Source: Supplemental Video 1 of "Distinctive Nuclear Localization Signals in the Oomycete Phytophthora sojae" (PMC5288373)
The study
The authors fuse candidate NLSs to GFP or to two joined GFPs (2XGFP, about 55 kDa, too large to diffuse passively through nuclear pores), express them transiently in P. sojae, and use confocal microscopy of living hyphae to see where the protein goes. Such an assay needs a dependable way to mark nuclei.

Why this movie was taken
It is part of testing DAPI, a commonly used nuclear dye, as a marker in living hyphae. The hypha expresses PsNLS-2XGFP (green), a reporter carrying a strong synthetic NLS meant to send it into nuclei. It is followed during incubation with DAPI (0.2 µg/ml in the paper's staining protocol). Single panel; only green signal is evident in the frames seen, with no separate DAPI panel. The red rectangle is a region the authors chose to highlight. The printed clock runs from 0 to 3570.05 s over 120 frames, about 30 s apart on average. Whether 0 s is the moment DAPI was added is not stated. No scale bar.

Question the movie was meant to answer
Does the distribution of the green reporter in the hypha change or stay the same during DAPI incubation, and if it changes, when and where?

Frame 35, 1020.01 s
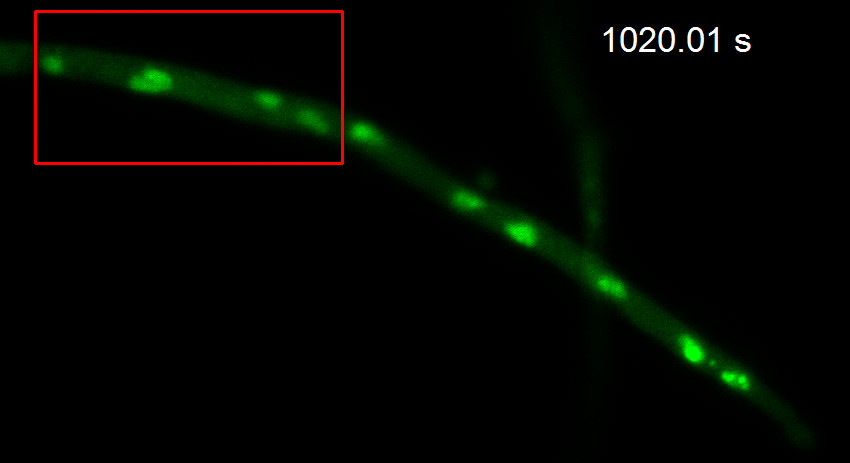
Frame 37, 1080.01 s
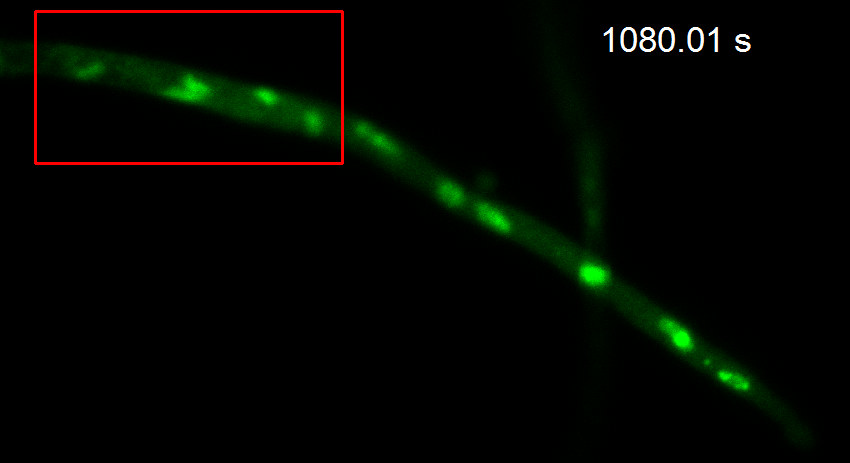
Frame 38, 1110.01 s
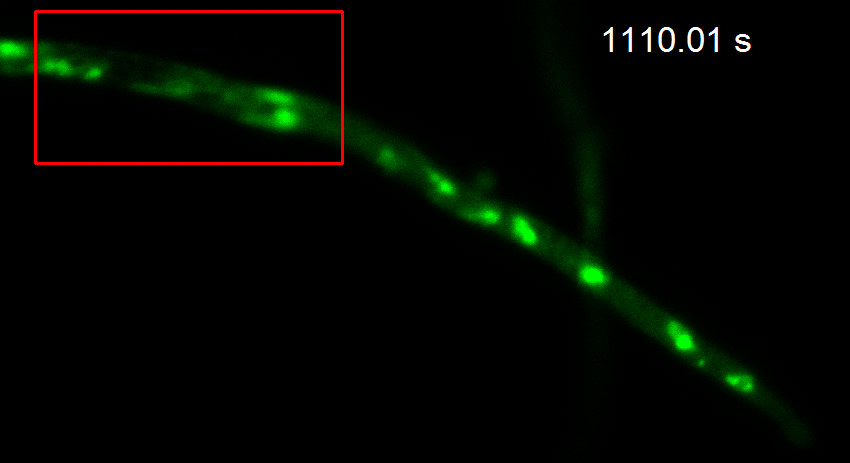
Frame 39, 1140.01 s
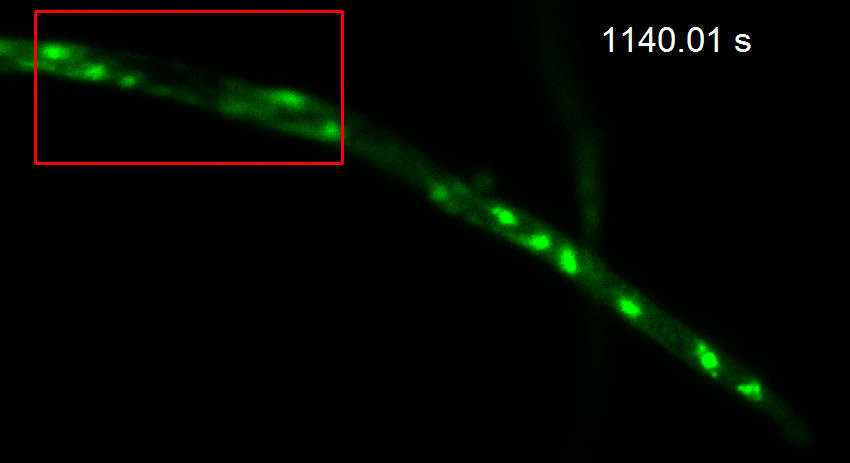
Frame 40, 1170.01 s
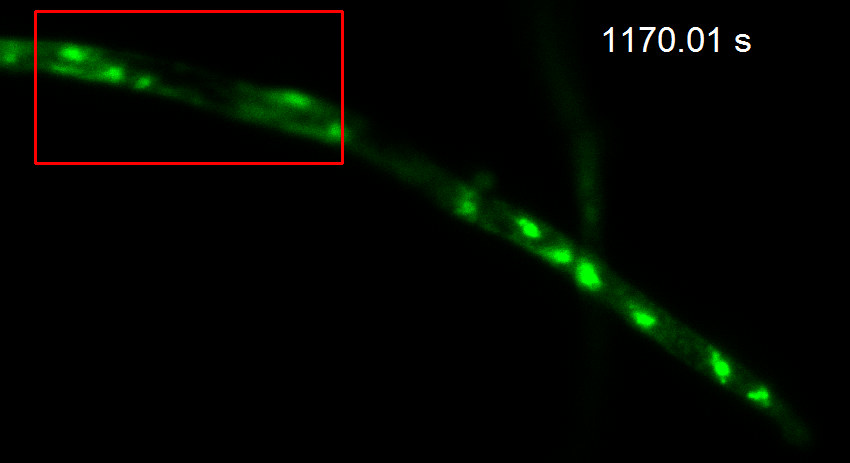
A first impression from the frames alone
Cytoplasmic break-up seems to spread tipward as a front. Seen: the rear of the highlighted region turns mottled at 1080 s. A dark patch crossed by strands opens behind its leading nuclei at 1110 s. The tube just ahead of the broad body darkens at 1140-1170 s, and the cytoplasm around and beyond the crossing becomes granular or net-like at about 1170-1320 s. Before this, the cytoplasm had brightened most in the same rear part. The order suggests a disturbance entering from older hypha outside the field, rather than every part reacting at once to a bath-applied dye. Inference: it could be a travelling calcium, turgor or vacuole-remodelling event, or pressure loss at a distant damaged site. Flow carrying already vacuolated cytoplasm forward could mimic a front.

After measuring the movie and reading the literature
Dye-treated hypha collapses, its older end first
About 18 minutes into filming with the dye DAPI, the contents of one living water-mould filament lurch toward the tip, break into clumps and dark gaps, and freeze; the older end is disturbed about a minute before the tip-side stretch, but a smoothly travelling front could not be shown.

The first reader proposed that break-up of the cytoplasm runs tipward as a front. The direct test, texture onset along the hypha, does not establish a front: with non-overlapping windows only 1 of 12 settings shows a significant order, and some are negative. The tip cap does not become granular at all. What survives is narrower: in one event in one hypha, the older zone is disturbed one to two frames before the tip-side zone.

The filament is a connected tube whose nuclei, lit by the reporter, act as floats. For 18 minutes they drift back and forth while the cytoplasm brightens, most at the older end. Between 1050 and 1080 s the 2 rearmost nuclei jump tipward, while none of the 5 nuclei from the middle to the tip does. The extreme rear is mottled at 1080 s and a dark gap opens there at 1110 s. Between 1110 and 1140 s the 3 front nuclei surge tipward, 2 of them clearly and the last marginally beyond their earlier range. Matching across that interval assumes nuclei keep their order; automatic matching is ambiguous in some sections, but the next interval is unambiguous. Motion then dies away within about two minutes and stays nearly absent.

Did flow merely carry damaged cytoplasm forward? Material does enter from the left. In the one tip-side gap that could be followed between two nuclei, however, the cytoplasm was smooth through 1110 s and became granular over the next 90 s at constant brightness. Earlier near-still frames were equally smooth, so blur is not a sufficient answer. The tube ahead of the rear body darkened because the front column moved away from it. Drift was below half a pixel, and the disturbance in the crossing hypha is confined to rows beside the main one.

I read this as injury-like collapse, older zone first. Cause and mechanism are untested: there is no dye-free movie, no second hypha, and no marker for viability, vacuoles, calcium or pressure. A travelling disturbance and zones failing in turn both remain open.

Figure S1C and its legend already report the 18-18.5 minute change and suggest newer hypha absorbs DAPI more slowly. The surge, gap opening and arrest were not found in what I read. Dark spaces and sudden arrest are known in drug-treated fungi. The practical point is modest: late frames of this movie may show a collapsed hypha, so reporter spread there need not mean altered import.

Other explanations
1. Graded local toxicity (the authors' suggestion: newer hypha absorbs DAPI more slowly). For: rear brightens most; tip cap unchanged; texture order is not a clean front. Against: after about 18 min the zones respond within one to two frames of each other, and the tip-side surge is coherent. About 0.4; compatible with mechanical coupling.

2. Flow carrying vacuolated cytoplasm forward. For: material enters from the left (first bin 146 to 384). Against: in-place granularity in the one gap tested, and divergence opening the S360-480 gap. As sole cause about 0.07; it contributes at the rear.

3. Motion blur hiding granules until the freeze. For: texture plateaus as motion stops. Against: 6 near-still earlier frames are as smooth (0.058). About 0.1 for fine granularity; it cannot explain the large gaps.

4. Height or focus change. In-plane drift is negligible; axial movement of the hypha is not excluded. About 0.05-0.1.

5. Scan order. The tip is lower in the frame; top-down scanning would sample it later and so work against a rear-first order. Direction and frame time are not stated.

6. Light or handling rather than DAPI. Not testable here; about 0.15-0.2.

7. Calcium wave: no reporter; untested.

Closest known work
Nearest: PMC5288373 (source, opened): same movie; regional timing stated with an older-first rationale. Left as new: nuclear-motion timing, tipward surge, gap opening by divergence, transport arrest.

PMC12884456 (opened in passages): Aspergillus fumigatus under AmBisome; rapid growth arrest and dark vacuole-like spaces in cytosolic fluorescence, peak at about 45 min. Same kind of dark spaces; septate fungus, no front in the passages read.

PMC6078979 (opened in passages): azole-killed A. fumigatus; expulsion of cytoplasm or arrest of mitochondrial dynamics. Septate, other drug, hours.

PMC6775453 (opened in passages): Phytophthora palmivora nuclei carried by bulk flow; says periodic flow reversal was not observed. Same use of nuclei as flow tracers; healthy hyphae.

PMC4820453 (opened in passages): oomycete calcium review; no hyphal wave in the passages read. PMC3740868 not available.

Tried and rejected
Texture onset as proof of a front: rejected, because 11 of 12 non-overlapping settings gave no significant order, some of them negative. The front speed and the 0.94 correlation from a check are withdrawn: they rest on hand-assigned times. Automatic section matching at f38-39 was partly ambiguous by one nuclear spacing. Simple carriage by flow, drift and shot noise rejected as sole causes. Scripts with no usable output, a failed drift call and an interrupted tracking run (whose printed front-nucleus ranges were kept) were redone.

